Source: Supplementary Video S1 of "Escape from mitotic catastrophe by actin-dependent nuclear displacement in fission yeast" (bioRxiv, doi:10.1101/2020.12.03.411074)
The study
The authors use live fluorescence imaging of fission yeast (Schizosaccharomyces pombe) to ask how the nucleus is positioned during mitosis, comparing wild type with temperature-sensitive mitotic mutants and testing the parts played by the cytoskeleton.

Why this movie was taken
It is the wild-type reference for the mutant movies. It shows a mitotic wild-type cell from a culture grown at 27°C and shifted to 36°C for 2 h before imaging. Green is LifeAct-GFP, which labels actin. Magenta is two markers in the same colour: mCherry-Atb2 (α2-tubulin, microtubules) and Cut11-mRFP (nuclear envelope, and also the mitotic spindle pole bodies), so they must be told apart by shape and position. Single merged panel, with the long axis of the cell horizontal. The printed clock runs from 0 to 22 min; the exact frame interval is not certain, and no scale bar is seen in the first and last frames.

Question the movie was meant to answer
In a wild-type cell in mitosis, where does the nuclear material lie along the cell axis over time, and how are microtubules and actin arranged meanwhile?

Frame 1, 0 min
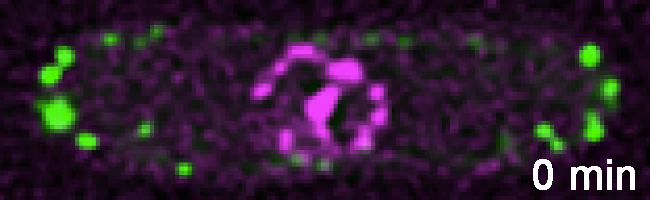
This fission yeast cell has just entered mitosis, with its nucleus close to mid-cell and a short spindle inside. *S. pombe* divides by closed mitosis: the nuclear envelope stays largely intact while spindle pole bodies set into it nucleate a microtubule bundle within the nucleus. In interphase, cytoplasmic microtubules pushing against the cell tips keep the nucleus centred. They normally disassemble at mitotic entry, so the movie asks what happens to nuclear position once that support is gone, and what actin does meanwhile.

Cut11-mRFP outlines the nucleus as a broken, rounded rim. The compact, oblique bar inside it is best read as mCherry-Atb2 in a short spindle, although a bright mass on the neighbouring rim could be a spindle pole body, where Cut11 also concentrates, or more spindle. No long microtubules run through the cytoplasm, as expected after mitotic entry.

LifeAct-GFP is concentrated in cortical patches at both tips, probably sites of endocytosis left from bipolar growth, so actin has not yet moved to the division site. Faint signal along the cortex beside the nucleus could be early contractile ring assembly, but is too weak to call. The spindle has yet to align with the cell axis and elongate.

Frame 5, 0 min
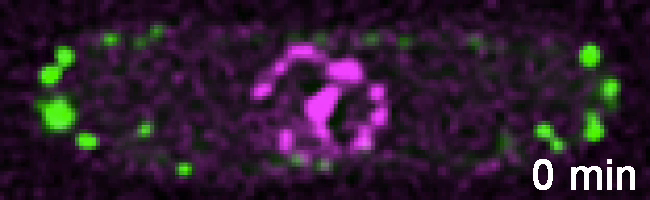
The cell shows no change in its nucleus, short spindle or actin, and the clock still reads 0 min, so this is almost certainly the same time point held on screen rather than a pause in mitosis. Actin itself supports that reading: in fission yeast, endocytic actin patches typically assemble, move inward and disassemble within about 20 seconds, yet every LifeAct-GFP patch at the two tips keeps its position and brightness. In a living cell, separate exposures even a fraction of a minute apart should show some patches replaced.

The unchanged mid-cell nucleus and oblique Atb2 bar therefore cannot yet be taken as evidence that the nucleus is held in place, or that the spindle is holding a constant length. The starting state stands as described, and nuclear position can only be judged once the clock advances.

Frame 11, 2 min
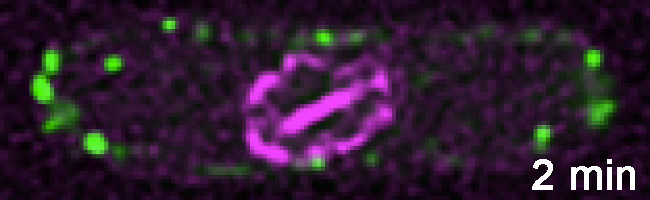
The spindle is assembling into a longer, more orderly bundle and turning toward the cell axis. The compact Atb2 bar becomes a straight rod at 1 min, then lengthens and swings from steep to shallow by 2 min, nearly spanning the nucleus. Sliding of antiparallel microtubules by kinesin-5 (Cut7), which separates the spindle pole bodies in fission yeast, probably drives this, although tilting into the imaging plane could add apparent length. With no visible astral microtubules, the turn may come from the spindle lengthening inside the confining envelope. The bright rim mass at one spindle end is probably a spindle pole body.

The Cut11 rim stays unsplit and near mid-cell, so the nucleus keeps its place as the spindle grows.

LifeAct patches at both tips have been replaced, as rapid turnover predicts, supporting the held-frame reading. Actin spots also lie on both sides of the cortex beside the nucleus, possibly early ring assembly, but no continuous ring has formed.

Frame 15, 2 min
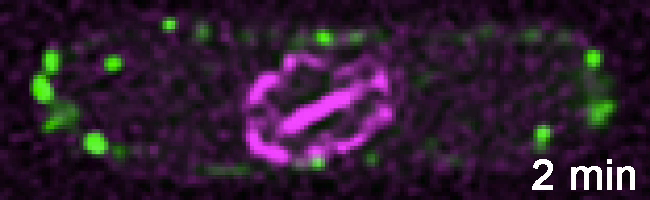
The cell shows no biological change here: this is the same 2 min time point held on screen. Every LifeAct-GFP patch keeps its place and brightness, including the short-lived endocytic patches at the tips, and the Atb2 spindle keeps its length and tilt inside the same Cut11 outline. The stillness therefore says nothing about whether the spindle has reached a steady length or whether the nucleus is being actively held near mid-cell.

One actin spot lies well inside the cell outline near one tip. It could be a patch carried inward on an endocytic vesicle, or a cortical patch on the cell's upper or lower surface if the image is a projection; one time point cannot separate these. Likewise, the spots flanking the nucleus will count as ring assembly only if they persist or join up at later clock times.

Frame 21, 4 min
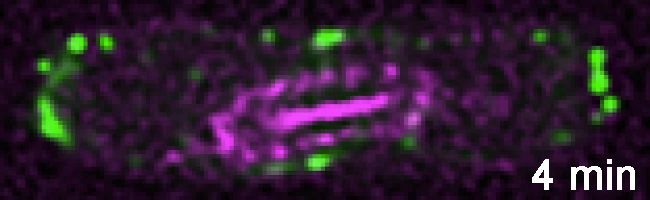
The spindle is now probably stretching the nucleus along the cell axis. As the Atb2 bundle becomes almost axial at 3 min, the Cut11 outline is already an oval more than twice as long as wide, and by 4 min it is about three and a half times as long as wide. Both nuclear ends move outward by similar amounts, so the nucleus stays centred near mid-cell, as balanced outward pushing on the two spindle poles would predict. This could be early anaphase B, but chromosomes are unlabelled. The bright rod is slightly shorter at 4 min than at 3 min and stops short of the rim. Its ends may be thinner bundles or out of focus, so the link to the envelope is inferred. A short filament now projects from one nuclear end toward its tip, probably an early astral microtubule from that pole.

LifeAct spots persist on opposite sides of mid-cell. A short row on one side at 3 min has become a compact, brighter spot by 4 min, with a brighter partner opposite. This strengthens the case for ring assembly, probably node condensation by formin-made actin and myosin II, with the ring cut in cross-section. Actin patches remain at both tips.

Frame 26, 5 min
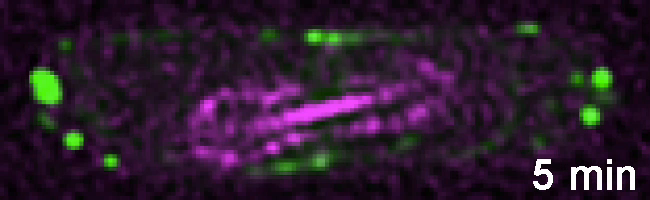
The spindle is probably pushing the nucleus into a longer, narrower shape, now more clearly resembling anaphase B. Both ends of the Cut11 outline move outward by roughly equal amounts, so the nucleus stretches while its midpoint stays near mid-cell. That symmetry fits balanced pushing on the two poles, but does not show what keeps the spindle centred. The envelope remains one elongated compartment.

The brightest part of the Atb2 bundle is slightly shorter even as the nucleus lengthens, with fainter signal continuing from its ends. It is therefore probably the central overlap of antiparallel microtubules, flanked by thinner bundles, so its length should not be read as spindle length; focus could also contribute.

LifeAct-GFP persists on both sides of mid-cell but is more spread out, and dimmer on one side, so the compaction noted at 4 min has not progressed steadily. Ring assembly remains plausible but unconfirmed. Patches at both tips have rearranged again, consistent with continued endocytic turnover.

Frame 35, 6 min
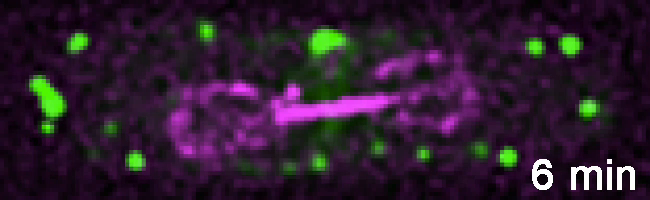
The nucleus is dividing into two lobes joined by a narrow bridge, so anaphase B is now well supported. In closed mitosis, the elongating spindle probably pushes the poles apart and draws the envelope between them into a thin tube around the microtubules. Two Cut11-outlined lobes now lie on either side of a waist filled by the Atb2 bundle, whose bright segment is somewhat longer; Cut11 hugging that bundle could not be told apart from it. The knob at one end of the bundle may be envelope where lobe meets bridge. The outer ends have moved apart by similar amounts, keeping the midpoint near mid-cell.

LifeAct-GFP now forms a faint band across the cell at the nuclear waist, with a bright cortical spot at one edge and a weaker one opposite. This strengthens the case for a contractile ring, perhaps seen in projection. It is unlikely to be pinching the nucleus, because the band spans the cell's width without visible furrowing. Actin patches remain at both tips and now also dot the cell sides.

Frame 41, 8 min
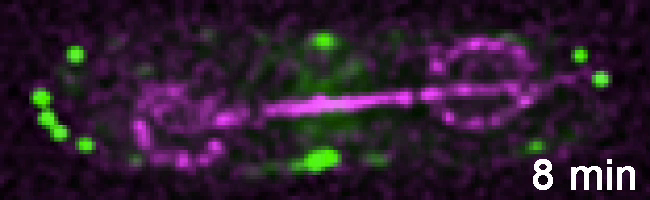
Anaphase B is carrying the two nuclear lobes toward opposite tips, probably as kinesin-driven sliding and plus-end growth lengthen the spindle. At 7 min, Atb2 signal runs nearly continuously to a bright spot on the far side of each lobe, probably the spindle pole bodies. This supports the earlier reading of the brightest segment as central overlap, with thinner bundles reaching the poles. By 8 min the lobes are farther apart and rounder, though one pole is no longer visible, probably out of focus. One lobe moved somewhat farther than the other, yet the pair stays roughly centred on the division site. Whether Cut11 membrane still encloses the bridge cannot be resolved.

A thin filament now extends from one pole toward its tip, longer at 8 min than at 7. It is probably an astral microtubule, which fission yeast forms in anaphase B; whether it exerts force is unknown.

LifeAct-GFP remains at both edges of mid-cell with diffuse signal between, supporting a persistent contractile ring, still without furrowing. Tip patches continue turning over.

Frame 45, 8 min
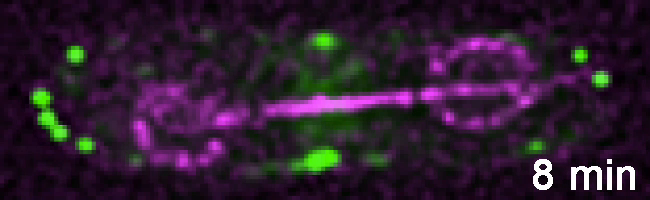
The cell shows no biological change here: this is the same 8 min time point held on screen, since even the short-lived endocytic LifeAct-GFP patches at both tips keep their places and brightness. The stillness is therefore no sign that anaphase B has paused or that the astral microtubule has stopped growing.

The held view does clarify how the spindle sits in the dividing nucleus. In one daughter lobe, Atb2 signal crosses the Cut11-outlined interior to the rim facing the tip, as expected if the pole body is set in the far side of the envelope and carries that lobe outward from its leading edge. In the other lobe the signal fades near the bridge side, so the same arrangement there is only inferred; the bundle probably leaves focus. The two cortical actin spots flank the brightest part of the spindle, placing the presumed ring near the midpoint between the daughter nuclei.

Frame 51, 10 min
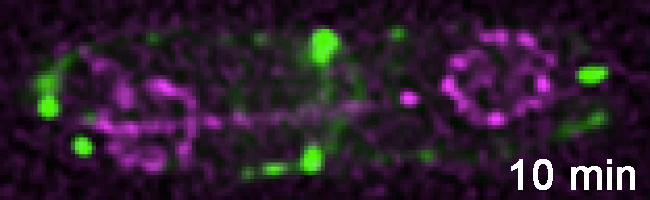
The spindle is probably disassembling as anaphase B ends, leaving two separate daughter nuclei. The lobes move farther apart by 9 min but little more by 10, so outward transport is slowing, with the pair still roughly centred on the division site. The continuous Atb2 bundle becomes uneven and beaded at 9 min, then by 10 min is a faint remnant. Both Cut11 rims stay visible, which argues against simple loss of focus, although the bundle could have bent out of plane.

One daughter now has a rounded, nearly closed rim with no spindle crossing it. A detached bright dot on its bridge side may be bridge membrane or a microtubule fragment. The other daughter keeps a linear signal inside, so separation may be uneven. The earlier astral filament is no longer clear, but by 10 min a beaded streak runs obliquely from the opposite daughter toward its own tip, probably another astral microtubule.

LifeAct-GFP swells at one side of mid-cell at 9 min, then compacts by 10, with faint strands toward the opposite spot. Ring maturation and patch recruitment probably both contribute; no furrow is visible.

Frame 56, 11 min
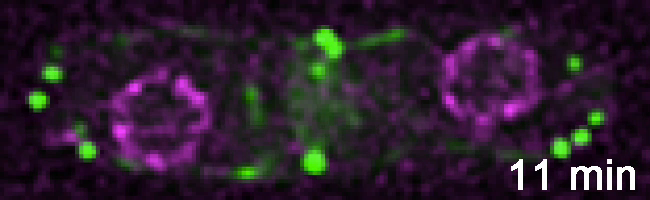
The two daughter nuclei are now probably fully separate, with the spindle disassembled between them. The lagging daughter loses its strong axial Atb2 line and rounds into a nearly closed Cut11 rim like its sister's. The faint bundle across mid-cell and the detached dot also disappear, so both were probably short-lived remnants of the spindle or bridge. This supports spindle breakdown over bending out of focus and suggests that the uneven separation has resolved.

The nuclei also lie about 6% closer together, because both draw back from their tips by similar amounts. This may be relaxation after pole pushing ends, but rounding accounts for part of it. A faint filament runs from one nucleus toward its tip, probably an astral or newly formed cytoplasmic microtubule.

LifeAct-GFP keeps its two cortical spots, no closer together, with diffuse signal between them and a short cable-like streak beside one. The presumed ring therefore persists without detectable constriction, while tip patches continue turning over.

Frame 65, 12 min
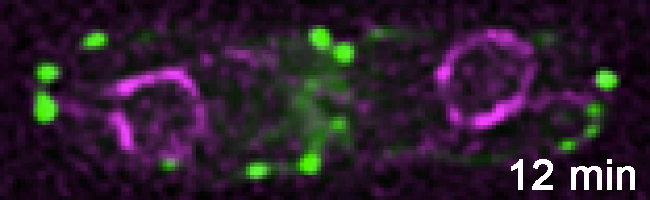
The daughter nuclei have stopped separating and are probably re-establishing microtubule links with the cytoplasm as the cell exits mitosis. Their spacing hardly changes, so the slight approach seen at 11 min has not continued, and the pair still lies on either side of the division site.

Faint filaments, probably Atb2-labelled astral or new cytoplasmic microtubules, now run from both nuclei toward their tips; one curves near the tip. A short segment also lies between one nucleus and the division site, where a tip-directed aster from the pole is a less likely source. That nucleus has lost its round outline, with two bright, straight edges converging toward the tip, near where its tipward filament begins. Microtubule force on the pole body may be drawing out the envelope there, but microtubules lying along the rim would look similar in this shared channel. The other nucleus is slightly oval.

LifeAct-GFP strands across mid-cell are more distinct, while the cortical spot on one side has become two. The presumed ring may still be remodelling, but its edges are no closer together. Tip patches have again turned over.

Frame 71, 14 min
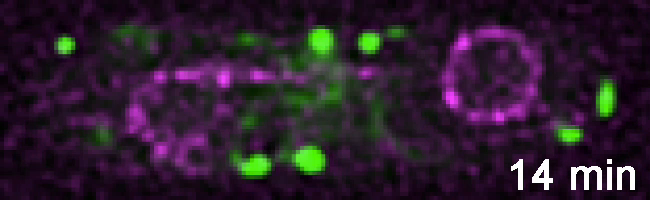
A microtubule bundle now lies alongside one daughter nucleus and reaches the division site, as the cell probably builds the post-anaphase microtubule array of late mitosis. At 13 min a long, gently curved filament, best read as Atb2, runs from the tip side along the nuclear edge toward mid-cell. By 14 min its tip-side part has faded and the rest is beaded, crossing the LifeAct strands with a last dot just beyond them. In fission yeast, such bundles grow from organizing centres on the contractile ring toward both cell ends and often look continuous across it (PMC10047812), so this array fits better than an interphase one. The filament's own origin and polarity are not visible. Its path favours the earlier alternative that microtubules along the rim, rather than stretched envelope, made the straight edge at 12 min.

The other nucleus has rounded up, and its filament is no longer clear. That nucleus stays in place, while its sister has drawn slightly away from its tip, so the pair still flanks the division site.

LifeAct-GFP clusters at the edges of mid-cell at 13 min, then resolves into two spots per side, while fewer patches show at the tips. Endocytosis may be shifting toward the division site; the presumed ring has not narrowed.

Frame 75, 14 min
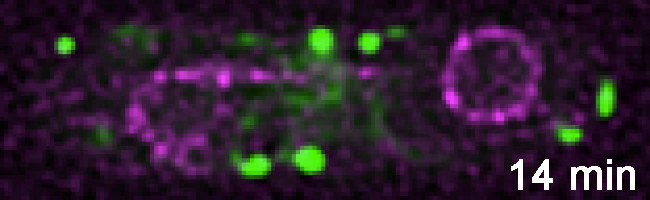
The cell shows no biological change here: this is the same 14 min time point held on screen, since even the short-lived endocytic LifeAct-GFP patches keep their places and brightness. The stillness therefore does not show that the daughter nuclei are anchored, that the microtubule bundle beside one of them is stable, or that cytokinesis has paused.

The held view helps sort the four actin spots at mid-cell. A ring cut in cross-section should give one spot on each side of the cell, and one pair does lie almost directly opposite, at nearly the same place along the cell as the paired spots seen every minute since 4 min. Endocytic patches last only about 20 seconds, so this pair is best read as the contractile ring. The other two spots are offset along the axis toward opposite daughters and are probably endocytic patches gathered nearby. The pair's outer edges are as far apart as at 9-13 min, so the ring has not yet narrowed. A faint, curved LifeAct strand leads from mid-cell toward the rounded nucleus's half of the cell and may be a formin-made actin cable.

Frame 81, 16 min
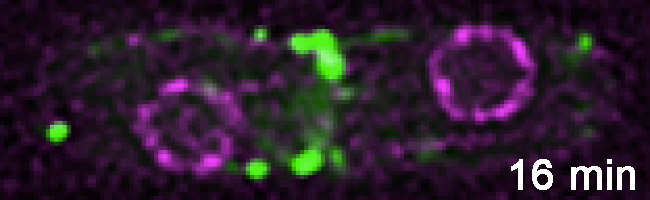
Actin is concentrating at the division plane, probably as the ring matures and endocytic patches gather for septum building. At 15 min LifeAct strands fan across mid-cell on one daughter's side, and a curved streak, probably a formin-made cable, runs near the cortex. By 16 min the strands have narrowed to a faint band, and the separate spots on one side have become a bright mass reaching inward from the cortex. The opposite spots stay at the edge, so this could be uneven ring ingression or merely clustered patches; one time point cannot decide. Few patches remain at the tips, supporting a shift of endocytosis to mid-cell.

The Atb2 filament is clearest at 15 min, passing the now rounded daughter nucleus tangentially into mid-cell, which confirms it as a microtubule bundle rather than drawn-out envelope. By 16 min only fragments remain, from disassembly or loss of focus. Both nuclei have edged slightly toward the division site, as expected if cytoplasmic microtubules begin centring each in its daughter half, although no visible microtubule links that force to both nuclei.

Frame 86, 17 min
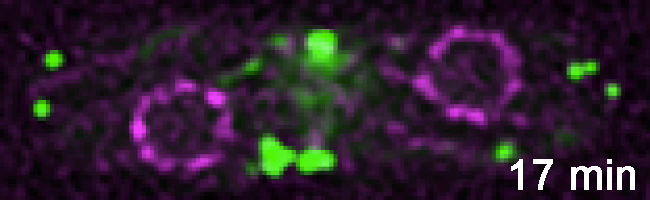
One daughter nucleus is moving back toward the division site, possibly under force from newly forming cytoplasmic microtubules. Its whole Cut11 outline shifts inward, and its rim comes to a blunt point facing mid-cell, where faint filaments, probably Atb2, lead toward the division site. A microtubule attached to the envelope or pole body there could be drawing it out, but one merely touching the rim would look similar. The sister nucleus is rounder and has barely moved, so the pair's approach is uneven.

LifeAct-GFP no longer reaches inward from one side of mid-cell: that mass is now a compact cortical spot, while two large clusters occupy the opposite edge. Uneven ring ingression is therefore unlikely, and clustered endocytic patches fit better. Diffuse LifeAct signal still crosses mid-cell, without a visible furrow. An oblique streak toward the stationary nucleus is probably an actin cable. Several patches are back at both tips, so the earlier shift of endocytosis to mid-cell is partial at most.

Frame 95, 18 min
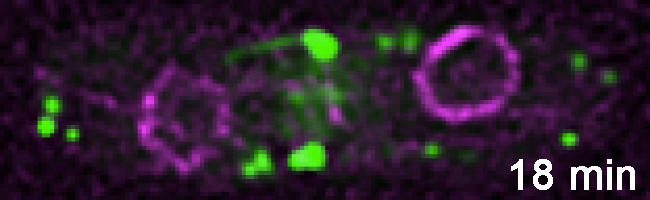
The daughter nuclei are holding their positions while the shape of each changes, so the forces acting on them are probably local and short-lived. The nucleus that had moved inward loses its blunt point and rounds up without drawing back or advancing, which argues against a sustained pull there. Part of its rim on the division-site side is now bright and straight, either a short microtubule bundle lying against it or denser Cut11 signal. The sister's Cut11 rim becomes angular and dimmer. Microtubules could be deforming it, since a faint filament approaches from its tip, but a focus change would also explain the dimming.

A short, bright rod, probably Atb2, appears among the actin at mid-cell. It fits microtubule nucleation at the division site, although a passing bundle is possible.

A LifeAct-GFP cable now joins the cortical actin at one side of mid-cell and runs along the cortex toward the angular nucleus, supporting actin cable assembly from the division site. The main clusters remain as far apart across the cell, so ring constriction is still not evident.

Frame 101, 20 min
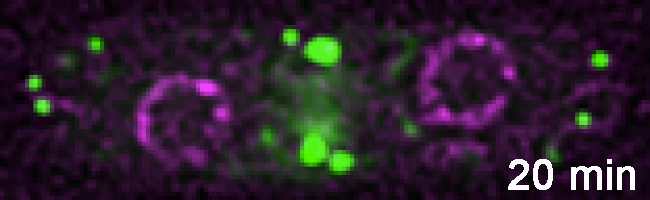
The contractile ring may be starting to constrict, the first such sign in this cell. The main LifeAct clusters on opposite sides of mid-cell are marginally closer at 19 min, and by 20 min both sit slightly inward, with their outer edges about a tenth nearer each other than at 14-17 min, while a smaller patch beside each stays closer to the cortex. LifeAct also fills a more continuous band between them, as a ring seen in projection might. Patch turnover could mimic so small a shift, as at 16 min, so it needs to persist.

The daughter nuclei hold their places. The angular one is round again by 19 min, so its distortion was transient. Faint filaments, probably Atb2, run between mid-cell and both nuclei at 19 min but mostly fade by 20, leaving a short segment beside one nucleus. They fit a dynamic post-mitotic array, but show no sustained pull on either nucleus. The mid-cell rod and cortical actin cable are also gone, while several endocytic patches remain at both tips.

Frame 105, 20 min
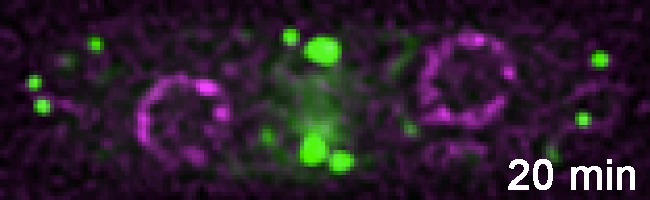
The cell shows no biological change here: this is the same 20 min time point held on screen, since even the short-lived endocytic LifeAct-GFP patches keep their places and brightness. The stillness therefore neither confirms nor rules out ring constriction, and does not show that the daughter nuclei are anchored.

The held view does help separate the two actin structures at mid-cell. The larger clusters lie nearly opposite each other, joined by the diffuse LifeAct band, as a ring cut in cross-section would. The smaller spots are offset toward opposite daughters and are more likely endocytic patches beside it, although patches could also contribute to the large clusters.

One daughter nucleus has two bright spots on its rim facing the division site. Cut11 normally leaves the spindle pole bodies after mitosis, so these are more likely short microtubules touching the envelope or locally dense Cut11 than pole bodies.

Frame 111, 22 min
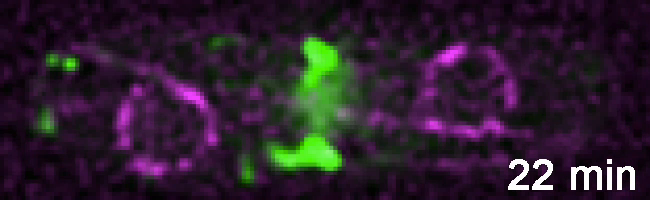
Actin is gathering into a narrower, brighter bar at the division plane, and the ring may be in the first stage of constriction. The diffuse LifeAct band tightens along the cell axis by 21 min, and signal between the cortical clusters rises by about a third from 20 to 22 min. By 22 min one cluster also extends inward. Its outer edge has kept the small inward shift first seen at 20 min, three time points running, which turnover of 20-second patches explains less easily. On the opposite side a broad cluster still reaches close to the cortex, perhaps because endocytic patches overlie the ring there. The outer edges remain roughly a tenth closer than before 18 min at most, so early constriction is probable rather than proven. Endocytic patches now show at only one tip.

The daughter cells keep building dynamic cytoplasmic microtubules. By 22 min a filament, probably an Atb2 bundle, runs from one tip along its nucleus's rim, and that nucleus has edged tipward. Any causal link is a guess. The sister becomes angular at 21 min, then has one flattened side continued by a thin filament, suggesting microtubules brushing or pressing on the envelope.

Despite these local shifts, the nuclei flank the division site almost symmetrically at the last printed time, with septation incomplete.

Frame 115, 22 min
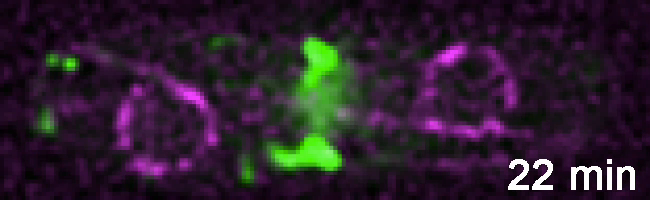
The cell shows no biological change here: this is the same 22 min time point held on screen, since even the short-lived endocytic LifeAct-GFP patches keep their places and brightness. The stillness does not show that the ring has stalled or that the daughter nuclei are anchored.

The held view does refine one reading. The flattened side of one daughter nucleus lines up with faint spots leading back to the division site and with the thin filament continuing tipward, so a single Atb2 bundle probably passes along that nucleus. Part of the straight edge may then be microtubule rather than deformed envelope, though the shared channel cannot separate them.

The movie therefore ends with septation incomplete. Through mitosis, the nucleus elongated and divided nearly symmetrically about mid-cell, and actin gathered between the daughters. It shows where these structures lie, but not which forces keep the nuclei centred.

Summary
Fission yeast divides its nucleus by closed mitosis: a spindle inside the nuclear envelope pushes the two poles apart. At 0 min a Cut11-outlined nucleus lies near mid-cell with a short, oblique Atb2 spindle, and LifeAct patches, probably endocytic, occupy both tips. By 2–3 min the spindle has lengthened and turned toward the cell axis. The nucleus is already a clear oval at 3 min, narrows further at 4–5 min, forms two lobes at 6 min and is drawn toward opposite tips by 7–9 min, as expected in anaphase B. The spindle breaks down at 10–11 min, leaving two rounded daughter nuclei. Thin filaments, first probably astral and later probably the post-anaphase array that grows from the ring (PMC10047812), come and go around them, and the nuclei drift back toward mid-cell until 17–18 min.

Cortical actin flanks the nucleus early, and from 4 min a pair of opposed spots stays at mid-cell, spanned by a faint band from 6 min. This is probably the contractile ring, with endocytic patches around it. Its outer width holds until about 18 min, then falls by up to a tenth at 19–22 min as the band brightens into a bar. Early constriction is therefore probable; deep ingression or completed septation is not seen.

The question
The movie answers where things lie clearly, for one cell. The nucleus is near mid-cell at 0–2 min, stretches about evenly in both directions at 3–6 min, and becomes two nuclei roughly symmetric about the division site from 7 to 22 min. The midpoint of the nuclear material stays within about 2% of cell length of the cell centre. Microtubules form one intranuclear spindle bundle until about 10 min, with only a few astral filaments outside it from 4 min, then dynamic cytoplasmic filaments. Actin occupies both tips and the mid-cell cortex, then concentrates at the division plane.

It answers only partly how position is maintained. Centring persists at 0–6 min, when no long cytoplasmic microtubules are visible, but nothing here tests whether actin or the spindle provides it. In the companion movie of a *cut7-22* kinesin-5 mutant cell, the spindle stays short and the nucleus drifts to one side of a ring that stays in place. That fits a role for the elongating spindle in keeping nuclear material balanced, but it is one cell, and delayed mitosis could also contribute.

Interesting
1. The daughter nuclei lie on opposite sides of the long axis (11, 17, 22 min), matching the spindle's tilt at 5 min. Spindle angle may set their off-axis position without later correction. The offset is clear, the cause moderately likely. Test: correlate anaphase tilt with later offset in many cells, in 3D.

2. After spindle breakdown the nuclei approach each other by nearly a fifth (10 to 18 min), then partly separate by 22 min. The approach comes in two steps: a quick one at 10–11 min that elastic relaxation and rounding could explain, and a slower one after 12 min, when cytoplasmic microtubules could be re-centring each nucleus. The approach is fairly sure, the causes uncertain. Test: track nuclei after adding a microtubule drug such as MBC once the spindle has broken down; only the slow step should be lost.

3. Cable-like LifeAct streaks extend from the division site toward the daughter nuclei (11, 17, 18 min). They could deliver cargo to the division site, or influence nuclear position, as actin cables can move the interphase nucleus without microtubules (PMC8015250). Their identity is probable, any nuclear role here a guess. Test: image a cable marker with the formin Cdc12 or For3 impaired, and measure nuclear movement.

